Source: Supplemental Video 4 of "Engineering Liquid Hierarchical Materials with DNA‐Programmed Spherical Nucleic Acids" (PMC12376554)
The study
The authors attach nucleic acids to gold nanoparticles, making "spherical nucleic acids" (SNAs). With four-branched DNA carrying self-complementary sticky ends, SNAs in NaCl solution gather into micrometre-sized bodies the authors call droplets. They test the physical properties of these and compare them with droplets made of DNA alone.

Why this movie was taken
It is one of a set of fluorescence recovery after photobleaching (FRAP) tests. According to the supplement, this one uses SNA droplets with 10 nm gold cores and thiol-tagged four-branched DNA; companion movies show all-DNA droplets and 5 nm cores. No cells are present. The DNA is labelled with Cy3, presumably the red signal, imaged by confocal microscopy. A laser bleaches part of one droplet, marked by the white box; bleaching removes fluorescence, not material. Other droplets in the field are outside the box. Single panel; clock in minutes at top left, from 0 to 6 min; scale bar 5 µm.

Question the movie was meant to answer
Does fluorescence in the bleached part of the droplet change over time, and if so, how fast and how completely?

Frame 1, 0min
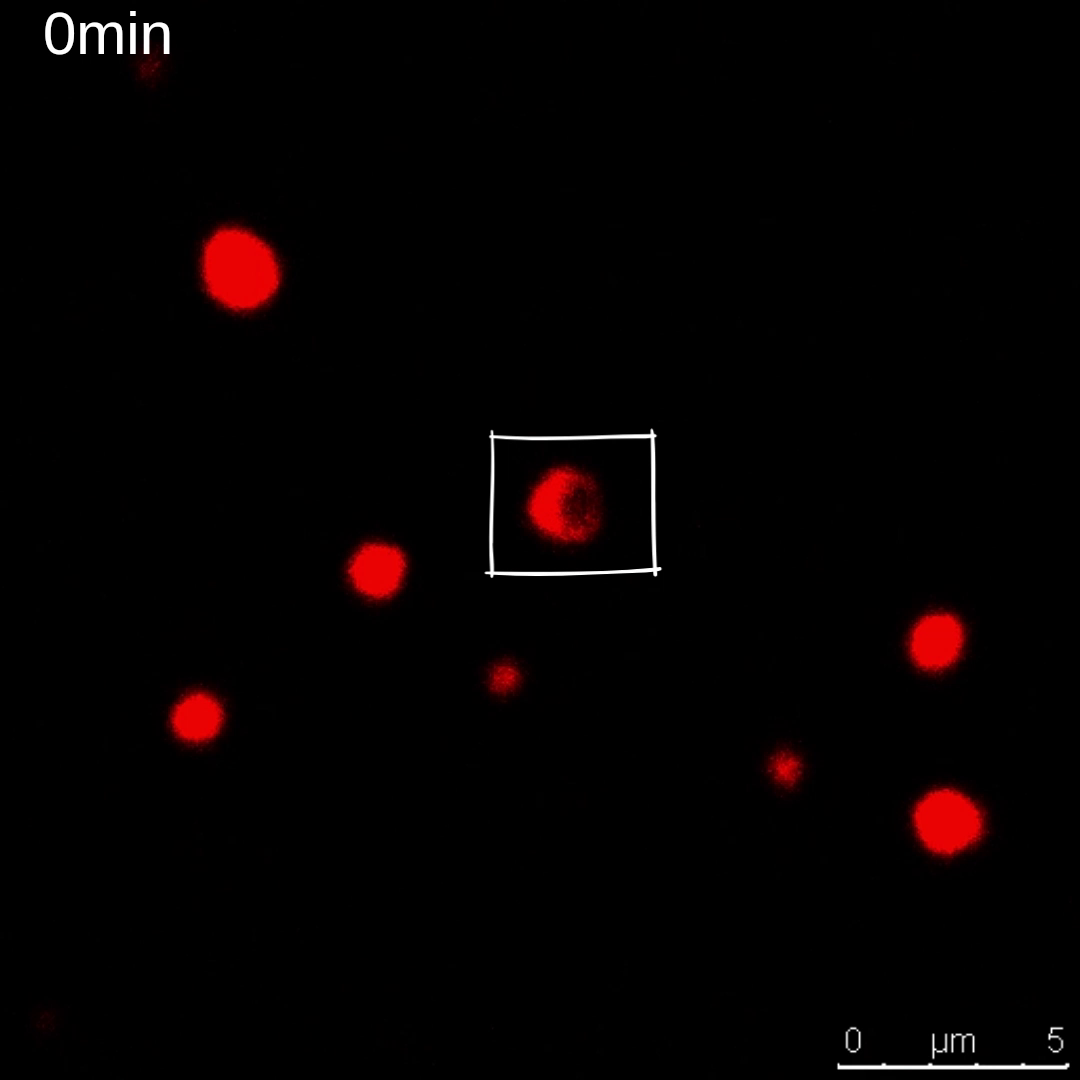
Each body here is a network of DNA-coated gold particles: 10 nm cores carry thiol-anchored four-branched DNA, whose self-complementary sticky ends pair with those on neighbouring particles while sodium screens the charge repulsion between strands. Each link is a short duplex that can open and re-pair, but one particle carries many strands, so it probably moves only when several links let go together. Whether the assembly flows like a liquid or holds like a gel depends on that exchange, and FRAP tests it: Cy3-DNA can re-enter a bleached zone only by moving within the droplet or arriving from solution.

The bodies are compact and nearly round, from about 0.7 to 1.9 µm across, which fits liquid-like rounding during assembly but does not show that they are fluid now. The dark surroundings suggest little free Cy3-DNA, so refilling would have to come mostly from within. In the boxed droplet, about 1.5 µm wide, one side has lost most of its Cy3 signal while the other stays bright, so no mixing has yet evened them out. Because the bleach took a large share of a small droplet, even full internal mixing should leave it dimmer than before. The unbleached neighbours serve as controls. About half the area of each large one is at the display ceiling, which could hide modest fading, but two dim bodies of about 0.7 µm are below it and would show a loss.

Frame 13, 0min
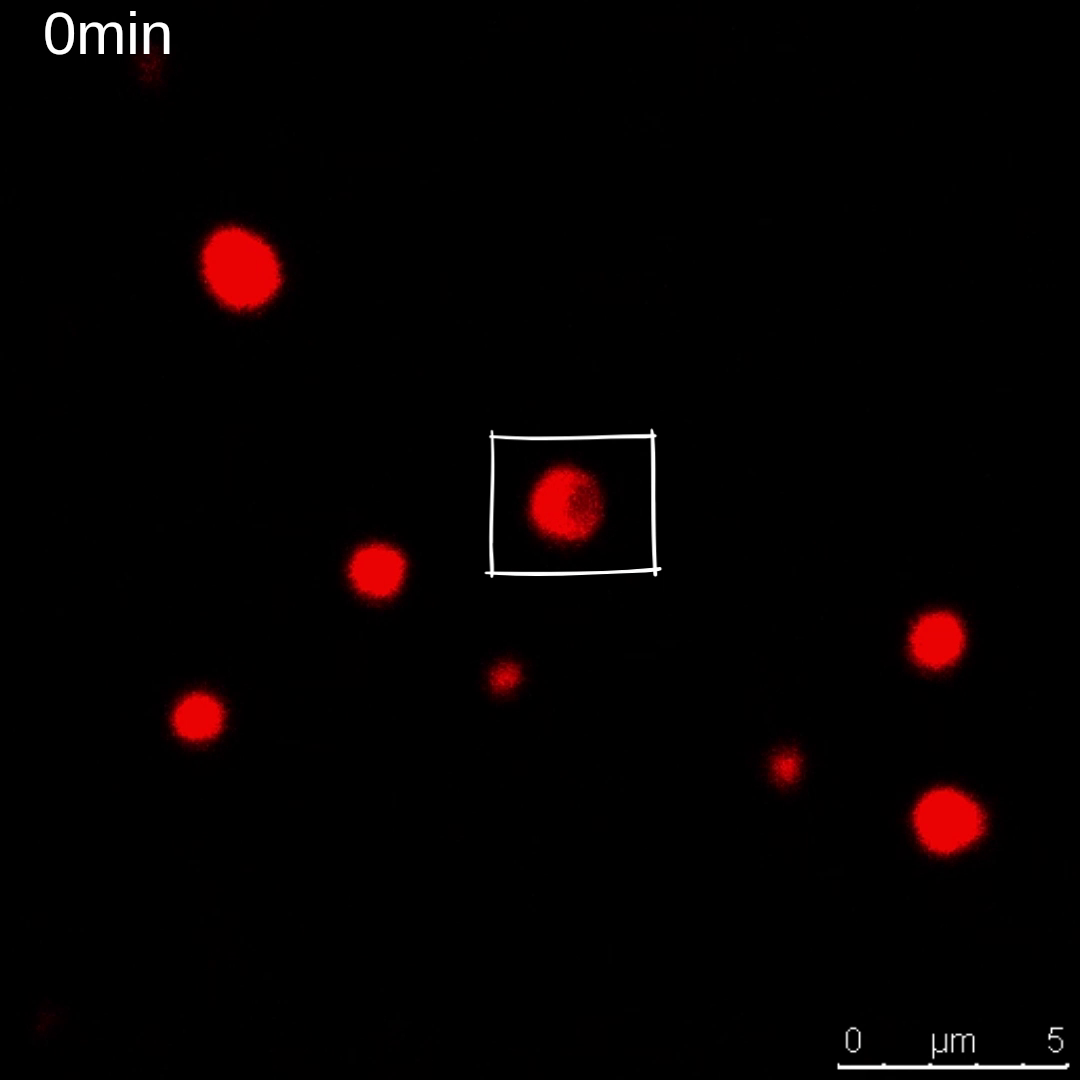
Cy3-DNA is already returning to the bleached side, so at least part of this network rearranges in what the clock suggests is under a minute. The dark zone has shrunk and lightened, the bright region has spread around it above and below, and a dim patch remains near the far edge. Filling in from the unbleached side is what diffusion within the droplet would produce, probably as sticky-end links open and re-pair. The movie cannot tell whether whole particles are moving or DNA is passing between them.

Internal mixing should also dim the donor side, yet that side looks as bright or brighter. Saturation could hide a loss, but Cy3 recovering from a reversible dark state, labelled DNA arriving from outside the focal plane or a small tilt of the droplet could also contribute. The neighbours hardly changed, which argues against a field-wide focus or laser shift. The droplet's outline is nearly unchanged, so recovery has not required it to deform.

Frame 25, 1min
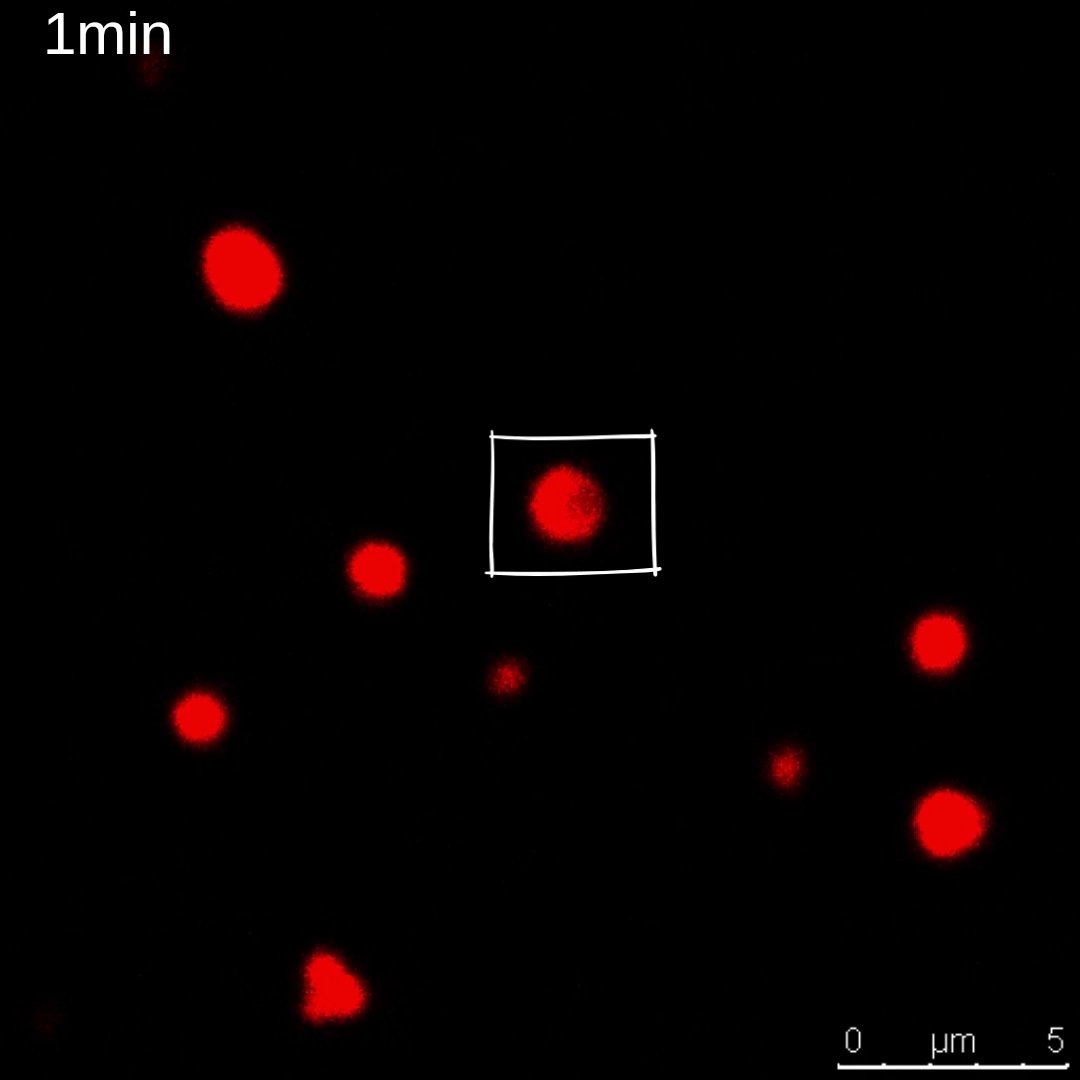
Cy3-DNA keeps filling the bleached side, so the network is still exchanging links, but by 1 min it has not evened out. The dim patch is lighter and blends more gradually into the bright side, with its weakest part still near the far edge, as expected if labelled DNA spreads inward from the unbleached region. Taking more than a minute to cross roughly 0.7 µm implies motion thousands of times slower than free particles of this size in water; that is a rough estimate, but it fits strands or particles held by many sticky ends that rarely all let go at once.

A lobed, roughly triangular body about 1.4 µm across now lies well below the boxed droplet, where nothing was visible before. It probably drifted or settled into the focal plane, since the dark solution holds little visible DNA to build it. Its lobes suggest droplets that stuck together without yet rounding up, though an irregular gel-like aggregate would look the same.

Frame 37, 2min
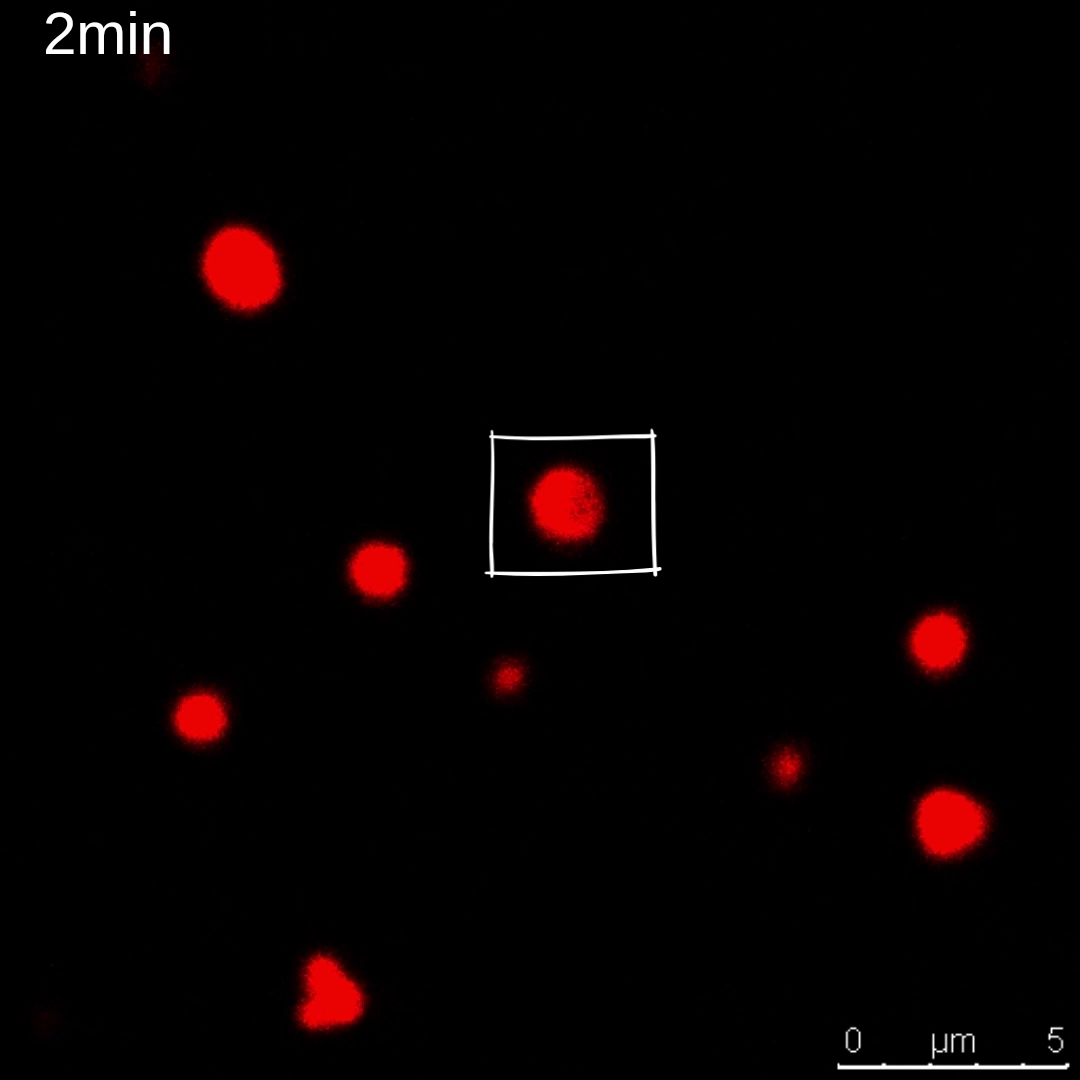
The network is still passing Cy3-DNA into the bleached zone, but the gain over this minute is smaller than in the first. The remaining patch, still against the far edge, is a little lighter and grainier, and its border is harder to pick out. Slowing is expected from diffusion alone, because the gradient that drives net exchange flattens as labelled DNA spreads. A fraction of strands held by too many sticky ends to move would also slow it, and only a later plateau could tell these apart. The graininess is probably pixel noise near saturation rather than separate domains.

The lobed body has shifted by roughly 0.1–0.2 µm and perhaps turned slightly, yet it keeps its lobes and notch. Surface tension has therefore not visibly rounded it in a minute, which suggests a very viscous or partly gel-like network. Local link exchange can evidently proceed in one droplet while whole-body reshaping in another stays slow. The neighbours remain steady.

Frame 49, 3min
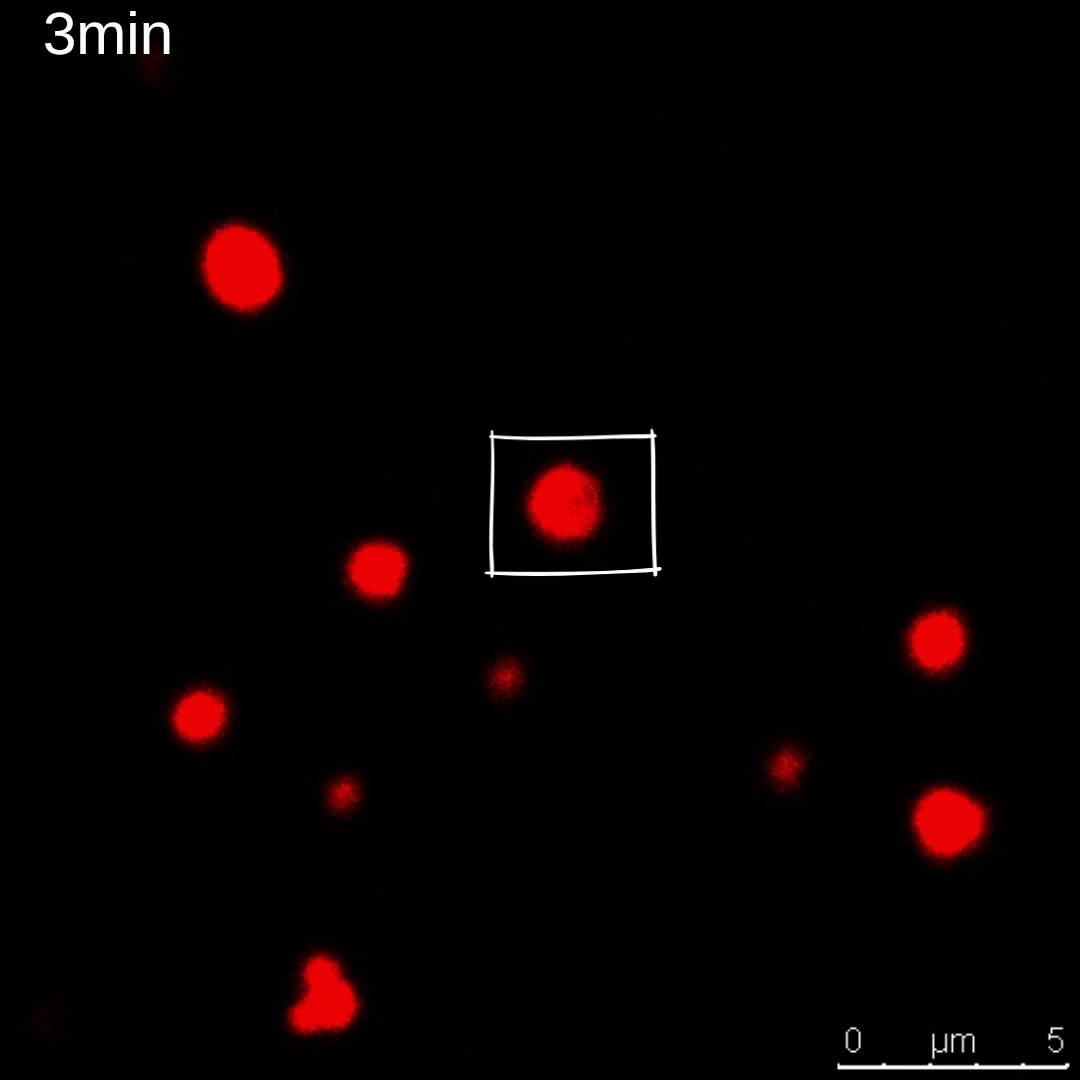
The bleached side is still gaining Cy3-DNA, so link exchange has not stalled by 3 min. The patch has contracted to a faint, speckled area near the far upper edge, and the lower far side now matches the donor half. This continued gain weakens the idea that a large fraction of strands is locked in place, though a small immobile fraction remains possible. With the display near saturation, the patch may vanish before labelled DNA has truly evened out.

The lobed body now shows three knobs, with a new indentation between its upper lobe and the rest. Fusion driven by surface tension would fill such notches, so the body has more likely turned or shifted in focus. This supports a cluster of small droplets stuck together, but makes its outline a weaker measure of viscosity than I suggested earlier. A dim body about 0.7 µm wide has appeared between it and the round neighbours, probably a droplet drifting into focus rather than newly assembled.

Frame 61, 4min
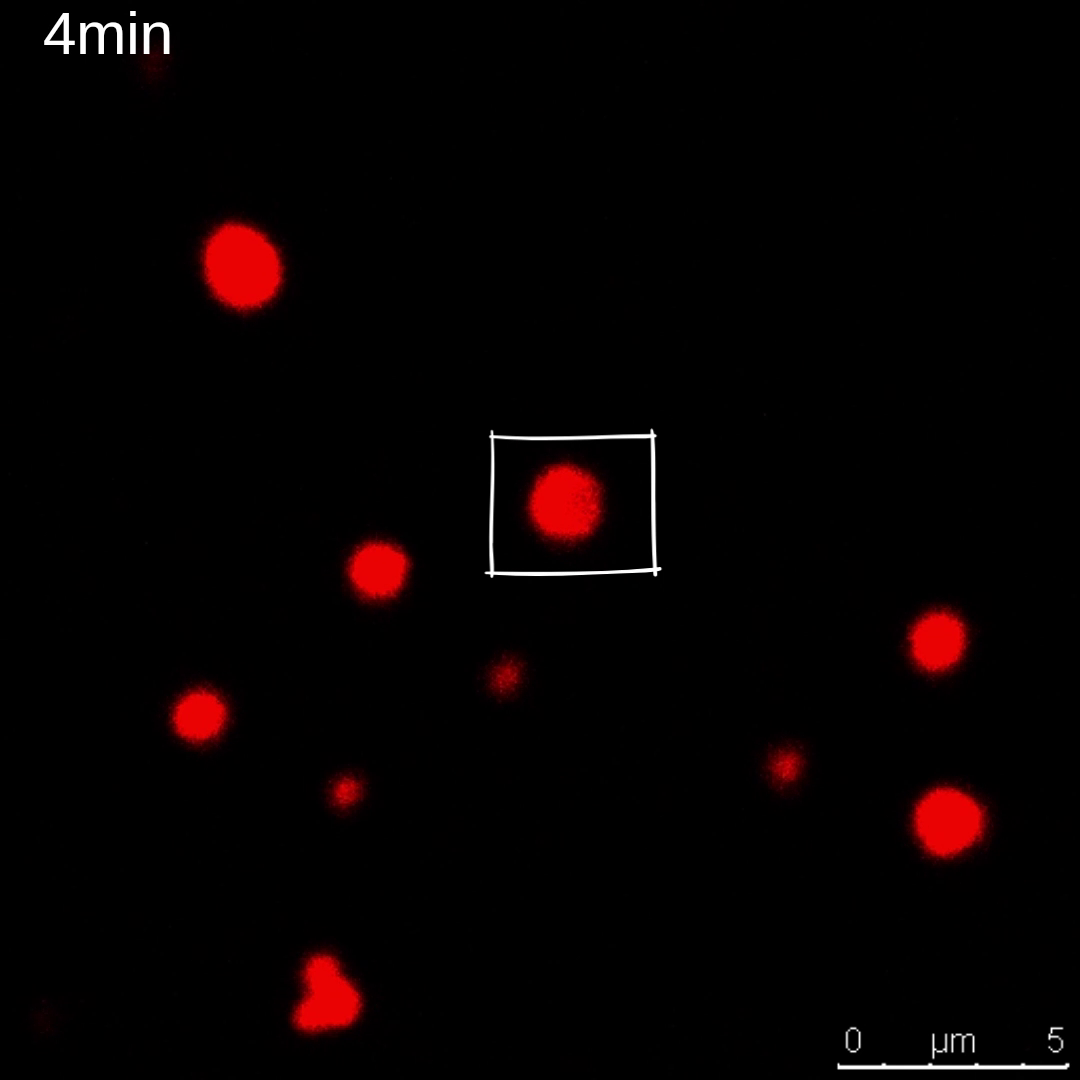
The network is still mixing Cy3-DNA into the bleached side, and by 4 min it is close to even. The darkest specks near the far upper edge have filled in, leaving faint graininess along the far side. The remaining change is small, as expected when diffusion has nearly flattened the gradient, so most of the labelled DNA seems able to exchange over minutes. Near-saturation still hides how complete the recovery is, and a small slow fraction remains possible.

The lobed body and the newer dim body each moved only about 0.1 µm. In water, free droplets this size should wander micrometres in a minute, so both are probably held, loosely, by the glass, as the steadier neighbours likely are. The lobed body kept its three knobs and notches while barely turning, which is better evidence than before that its joined parts round up slowly, though surface adhesion could also hold that shape.

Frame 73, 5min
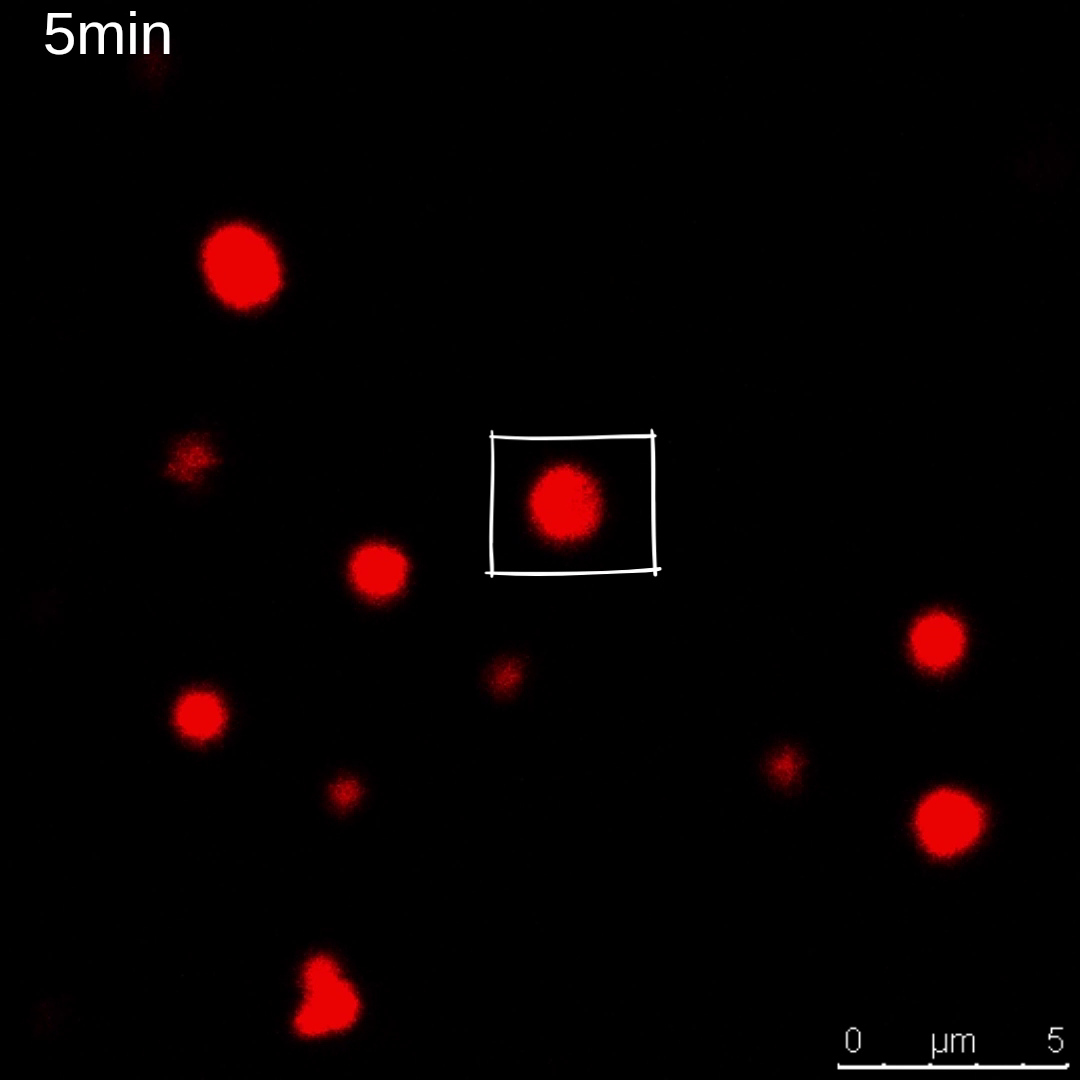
The network has nearly finished redistributing Cy3-DNA: the bleached side gained only slightly, leaving a few dim specks by the far upper edge. Most of the visible gain came in the first two minutes, and this slow tail fits diffusion across a nearly flat gradient, with no sign of a large locked fraction. Spreading over roughly 0.7 µm in a minute or two implies a diffusion coefficient of order 0.001 µm²/s, a rough guess because the display clips. The droplet now looks about as bright as its unbleached neighbours, although internal mixing alone should leave it dimmer, so saturation is probably flattering the recovery.

A dim, ragged body about 1 µm wide has appeared below the largest droplet. The neighbours held steady, so a drifting droplet or small cluster probably entered the focal plane. The lobed body keeps its knobs and notches, so local exchange still far outpaces any visible rounding there.

